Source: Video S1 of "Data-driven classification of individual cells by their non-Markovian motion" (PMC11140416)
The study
The authors film single cells of the unicellular, two-flagellated green alga Chlamydomonas reinhardtii (wild-type strain CC-1690) confined between two glass plates about 10 µm apart, close to the cell diameter. They track cell centres and analyse the trajectories mathematically; videos that resolve the flagella serve as an independent check.

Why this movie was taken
It is a representative example of one cell at a resolution that shows both the cell body and the flagella. Phase contrast, 40× objective, focused on the mid-plane of the chamber, under red light (>610 nm) to prevent phototaxis and flagellar adhesion. The glass is coated with a polyacrylamide brush against sticking. No dye or fluorescent marker; the white halo around the cell is typical of phase contrast. Single panel, recorded at 500 frames per second (2 ms per frame); printed clock 0 to 600 ms. Scale bar 10 µm.

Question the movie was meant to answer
How do the two flagella move relative to each other over time, and how does the cell body move with them?

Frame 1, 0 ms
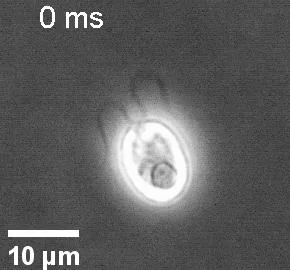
This *Chlamydomonas* cell swims with two flagella anchored at its anterior pole, and here it holds both forward in bent shapes that are roughly mirror images. Each has a proximal part reaching ahead and a distal part folded back, one beside the flank and the other curving over the opposite front shoulder. That fits a recovery stroke with the pair near the same phase, though a single frame cannot give the direction of motion.

The cell body is about 12 by 9 µm, so it nearly spans the chamber. The round inclusion opposite the flagella is probably the pyrenoid, the carbon-fixing body in the base of the cup-shaped chloroplast, and its position supports this front-to-back reading. I cannot identify the eyespot, so I cannot tell which flagellum is cis (nearest it) and which is trans.

From other work, dyneins slide the microtubule doublets of each axoneme to bend it at roughly 50 Hz, about ten frames per beat. At this scale viscosity dominates and the cell cannot coast. It advances because the extended power stroke pulls on more fluid than the folded recovery stroke pushes back. Matched beats should drive it forward with a back-and-forth wobble, and mismatched beats should rock or turn it. The movie tests whether the pair stays in step and how the body responds.

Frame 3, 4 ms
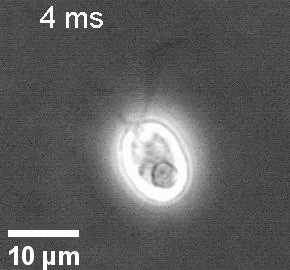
The cell is finishing its recovery stroke, which settles the direction left open in the first note. In the flagellum over the front shoulder, the bend rolls outward from about 6 to 9–10 µm ahead of the body within 2 ms. By 4 ms the folded tip has opened into a long, gently curved reach forward. Its span of roughly 12 µm suggests that nearly the whole axoneme is extended, probably ready for the power stroke. From other work, this bend travels toward the tip as dynein activity shifts along and between the doublets.

The partner also stays hooked and unfolds forward at 2 ms. By 4 ms only its base can be followed, probably because the rest moves fast or leaves focus, but that base has already begun to swing outward, so the pair is still roughly in step.

The body shifts by less than 0.1 µm but rotates about 2.5°, carrying the anterior pole toward the flank-side flagellum. A small turn without displacement fits two thrusts that are briefly unequal at the switch between strokes, perhaps because the front-arch flagellum extends first. Drag from the nearby glass, or contact with it, probably limits any further motion.

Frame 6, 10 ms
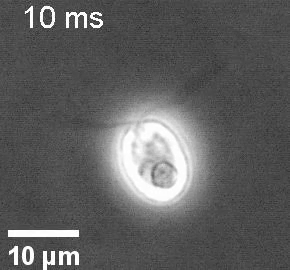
The cell has entered the power stroke, with both flagella sweeping outward and rearward from the anterior pole in opposite directions. The partner's base points forward and outward at 6 ms, then by 10 ms it stands out to the side as a nearly straight process about 10 µm long. The flagellum over the front shoulder swings toward its own side over the same period, with only its faint distal part visible by 10 ms. The pair is therefore in the same stroke, a breaststroke, although blur hides any small lag. From other work, the extended shape comes from dynein sliding that bends mainly the base, so the axoneme pushes sideways on the fluid.

The body turns back by only about 1° and shifts by a few hundredths of a micrometre while both flagella push hard, so weak force at the stroke switch cannot explain its lack of advance. The cell is probably held by close contact with the glass or residual adhesion, so the flagella may be pumping fluid past an anchored body that can still rock slightly.

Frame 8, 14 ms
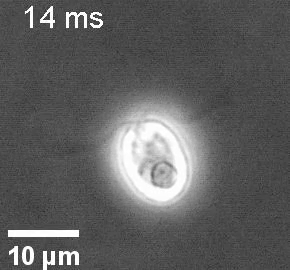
The cell is carrying its power stroke further back. The flagellum that stood out to the side at 10 ms now bends rearward: by 12 ms its base curves over the front shoulder toward the flank, and by 14 ms only that base and a faint distal smear beside the flank remain visible. The rest is probably blurred by fast motion or out of focus. The opposite flagellum is fainter still, but its weak trace also seems to shift from ahead of the body toward the side. That fits a continuing breaststroke, though it cannot reveal a small lag between the two.

The body makes no measurable advance through this stroke, only a slow turn of about 1° that carries the anterior pole toward the side of the front-arch flagellum. In free cells, the power stroke reaches a few hundred micrometres per second, so 4 ms should give about a micrometre of visible advance. Its absence strengthens the idea of a held body: the glass or a contact point probably balances the flagellar thrust, while the nearly matched strokes leave only a small turning torque.

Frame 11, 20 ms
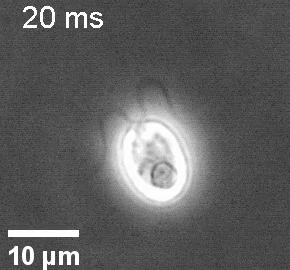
The cell has switched from the power stroke to recovery, folding both flagella back toward the front and closing one beat cycle. At 16 ms a faint distal segment still projects sideways beside the front shoulder. By 18 ms that flagellum is drawn in ahead of the body, and at 20 ms it arches about 5–6 µm forward with its distal part folded back over the shoulder. The partner's distal part moves from projecting away from the flank at 18 ms to lying along it at 20 ms. Folding reduces the backward drag of recovery.

The pair nearly repeats its 0 ms shape, so this beat takes roughly 20 ms, close to the expected 50 Hz. They share the stroke, but the front-arch flagellum turns its base forward about one frame before its partner.

The body also rocks once per beat: over this cycle it swung about 3° and came back almost to its starting angle, as expected if the two thrusts are not perfectly matched at every moment. It made no net advance, within about 0.03 µm, whereas a free cell would typically gain one to two micrometres per beat. The body is therefore most likely held but free to rock, although what holds it is not visible.

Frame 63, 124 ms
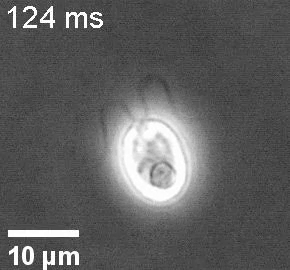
The cell is still beating a regular breaststroke with its flagella in step. Each flagellum completes five beats since 20 ms and returns to almost the same folded recovery shape, at about 48 Hz. From 104 to 124 ms the pair unfolds forward, opens to roughly equal angles about the body axis at 112 ms, sweeps back and refolds. At 122 ms one flagellum already arches forward while its partner's tip still trails beside the flank, which supports the small lag suspected earlier, perhaps 2 ms or less.

That lag has not visibly grown and neither flagellum has gained a beat, so the pair is phase-locked over this interval. In other work, this synchrony is supported by fibres that mechanically connect the flagellar bases (PMC11098555).

The body advances only about 0.1 µm, so it still appears held, but it does turn. It rocks by about 2° in each beat, and on top of that its anterior pole has swung some 3–4° toward the side of the front-arch flagellum. A slow turn of this kind fits slightly greater net thrust from the flank-side flagellum, or an off-centre contact with the glass. Because the body rocks at the beat rate, coupling through body motion cannot be excluded.

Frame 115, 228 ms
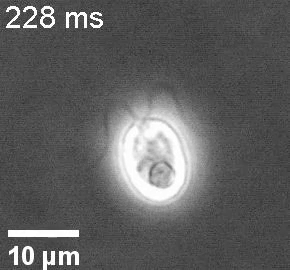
The cell keeps the same breaststroke, and its flagella stay in step through five more beats each. Both are again folding into recovery at 228 ms, marginally earlier in the beat than at 124 ms, which supports a rate near 48 Hz. In the latest cycle, the visible outward and rearward sweep lasts from about 212 to 224 ms, while the change to a folded shape takes only about 4 ms.

At 216 ms the flagella make similar angles with the tilted body axis. At 226 ms the one that forms the front arch already seems to have its base forward, so any lead remains small, within a frame or so. This favours stable coupling, probably through the basal-body fibre, but hydrodynamic coupling or coupling through body rocking remains possible.

The body keeps rocking by about 2° per beat and has turned another 3° or so toward the side of the front-arch flagellum, while advancing only about 0.1 µm. Sustained, nearly matched thrust therefore still fails to carry forward a body that is probably held, and the small mismatch in thrust appears mainly as turning.

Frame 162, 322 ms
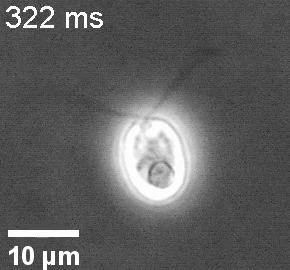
The cell keeps its in-step breaststroke, now early in the power stroke, with both flagella extended at similar angles to the tilted body axis. The folded shape at 228 ms falls between those at 312 and 314 ms. The pose at 322 ms is slightly earlier in the beat than at 302 ms. With four beats between the matching folds, both comparisons give about 21 ms per beat, or 47–48 Hz.

This cycle shows bends travelling from base to tip. At 310–312 ms the bases turn forward while the tips still trail beside the flanks. At 320 ms one flagellum's tip still bends outward although its base has straightened, probably as dynein activity shifts along the axoneme. Both bases have reversed by 312 ms, so the front-arch flagellum, which led earlier recoveries, has lost its lead here; if anything its partner is now marginally ahead. The timing offset is therefore not constant.

The body has turned about another 3° toward the side of the front-arch flagellum and still rocks by about 2° per beat, while advancing only about 0.1 µm. It is probably held but able to pivot.

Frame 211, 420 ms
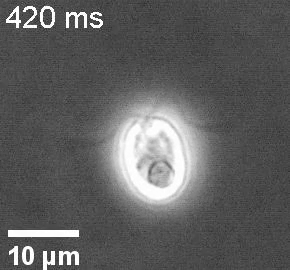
The pair slips: the flank-side flagellum breaks step, makes one extra beat, and then locks again. From 330 to 400 ms it completes four beats while its front-arch partner completes three. It starts recovery about 2–4 ms early near 332 ms and about 6 ms early near 350 ms. At 360 ms it is sweeping outward while its partner is folded in recovery, and at 366–370 ms it is folded while its partner is extended, close to antiphase. Its two quickest beats take about 15–16 ms, or 65 Hz, and its base sweeps through a narrower angle; the partner continues at about 22 ms per beat, or 46 Hz. By 400–404 ms both fold forward within a frame of each other again, with the front-arch flagellum slightly ahead, and at 420 ms both are ending a power stroke.

This is how two weakly coupled oscillators with different natural rates would lose and regain lock. In pipette-held cells it is the trans flagellum that slips, with an attenuated beat about 30% faster, while cis carries on unaffected and normally starts recovery slightly first (PMC3973360). Both traits make the slipping flagellum probably the trans one, though no eyespot confirms it. What triggered the slip is not visible.

The body responds. Its rocking grows from about 2° to about 6°, with the anterior pole swinging away from whichever flagellum is in its power stroke while the other recovers. The slow turn nearly pauses, with under 1° net over the interval, and the cell still advances only about 0.1 µm.

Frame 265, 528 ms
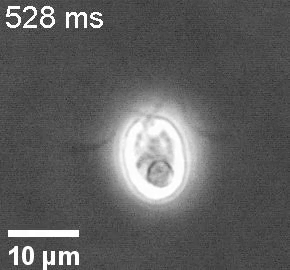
The cell is back in a regular, in-step breaststroke after the slip. Each flagellum completes five beats in this interval without gaining or losing one. The pose at 508 ms matches the one at 400 ms, giving about 21.6 ms per beat, or 46 Hz; 528 ms is just short of repeating 508 ms.

A small lead has returned, and it depends on the stroke. The flagellum that forms the front arch is already folded forward at 508 ms while its partner's tip still trails at the flank, and at 528 ms it again seems to start first. Yet at 518–520 ms both make similar angles with the tilted body axis, so the pair is realigned in the power stroke. In other work, too, the two flagella are most tightly synchronized in the power stroke and least so at the change to recovery (PMC3973360). Slightly different cis and trans waveforms, with basal coupling pulling them together each beat, could produce this.

The body's rocking has fallen back to about 2–3° per beat. Its slow turn toward the side of the front-arch flagellum has resumed, adding 3–4°, while the cell advances only about 0.1 µm. It is probably held but able to pivot, and the turn depends on the flank-side flagellum beating at its normal reach, if unequal thrust is the cause.

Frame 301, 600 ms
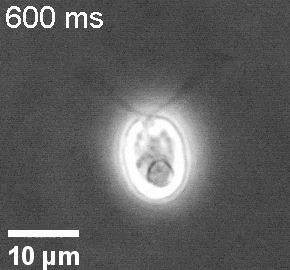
The cell has just begun another power stroke, with both flagella extended from the anterior pole. The pair stays in step through this last interval. The 600 ms pose nearly repeats 580 ms, and the 528 ms pose recurs close to 590 ms, three beats later, which gives about 48 Hz. The earlier 46 Hz estimates differ by no more than timing error. Over the 600 ms the front-arch flagellum has made about 28 beats and its partner about 29, the extra one gained in the slip between about 330 and 400 ms.

The front-arch flagellum turns its base forward at 590 ms while its partner still curves along the flank. It has largely unfolded by 596 ms, when the partner remains hooked, so its lead spans the whole recovery stroke. The power-stroke angles about the tilted body axis at 584 and 600 ms are again similar. This fits intrinsically different waveforms pulled back together each beat, probably through the basal-body fibre.

The body shows almost no net turn in this interval, but it still rocks by about 1–2° in each beat. That is small, yet it means that coupling through body motion cannot be ruled out. Its missing advance, about 0.05 µm here, probably reflects a cell held by the glass or a contact point.

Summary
*Chlamydomonas* beats its two anterior flagella in a breaststroke: extended axonemes sweep outward and rearward, then fold forward to reduce drag. The first beat ran from the folded pose at 0 ms through a power stroke (about 6–14 ms) to refolding by 20 ms, and the pair stayed in step at 46–49 Hz until about 320 ms. In most of these beats the front-arch flagellum began recovery up to one frame early and matched its partner in the power stroke.

Between about 330 and 400 ms the pair slipped. The flank-side flagellum made four beats while its partner made three, passing close to antiphase at 360–370 ms. Its fastest beats reached about 65 Hz with a narrower sweep. From 400 ms the pair was locked again, and stayed so to 600 ms. In all, one flagellum made about 28 beats and the other about 29.

The body rocked about 2° per beat, and about 6° during the slip. Its anterior pole also turned about 14° toward the side of the front-arch flagellum over 600 ms. Its centre advanced only about 0.6 µm, whereas a free cell would cover tens of micrometres. The background stays fixed, and the companion cell moves about 12 µm across an equally fixed view, so re-centring is unlikely. The cell is probably held but able to pivot.

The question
Largely answered. The flagella move as near mirror images, phase-locked with a small recovery lead for one of them, until one slip adds an extra beat to the other. The body answers flagellar phase directly. In-step beating gives slight rocking and a slow turn. During the slip the anterior pole swings away from whichever flagellum is in its power stroke, and the slow turn nearly pauses. Because normal forward swimming is absent, the movie cannot show how a slip changes swimming speed or path. It also cannot say whether basal fibres, fluid or rocking restored synchrony.

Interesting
1. Before the slip, the front-arch flagellum's lead vanished by about 312 ms, then reversed. A faster natural rate in the flank-side flagellum, freed as coupling was overcome by noise, would explain this drift. The slip is clear; its trigger is a guess. Many slips from many cells would show whether a lost lead predicts one.

2. The slipping flagellum is probably trans. In other work trans slips with a faster, attenuated beat, and cis starts recovery slightly first (PMC3973360); both match. I am moderately confident, as the eyespot is not identified. Imaging the eyespot would decide.

3. The slow turn runs toward the front-arch side and stalls while the flank-side flagellum beats with reduced reach. The flank-side flagellum may produce slightly more thrust in normal beats, but an off-centre contact with the glass could contribute. Tracing both waveforms in many cells, and comparing *vfl3* mutants, which have defective basal-body fibres, would separate thrust asymmetry from coupling.

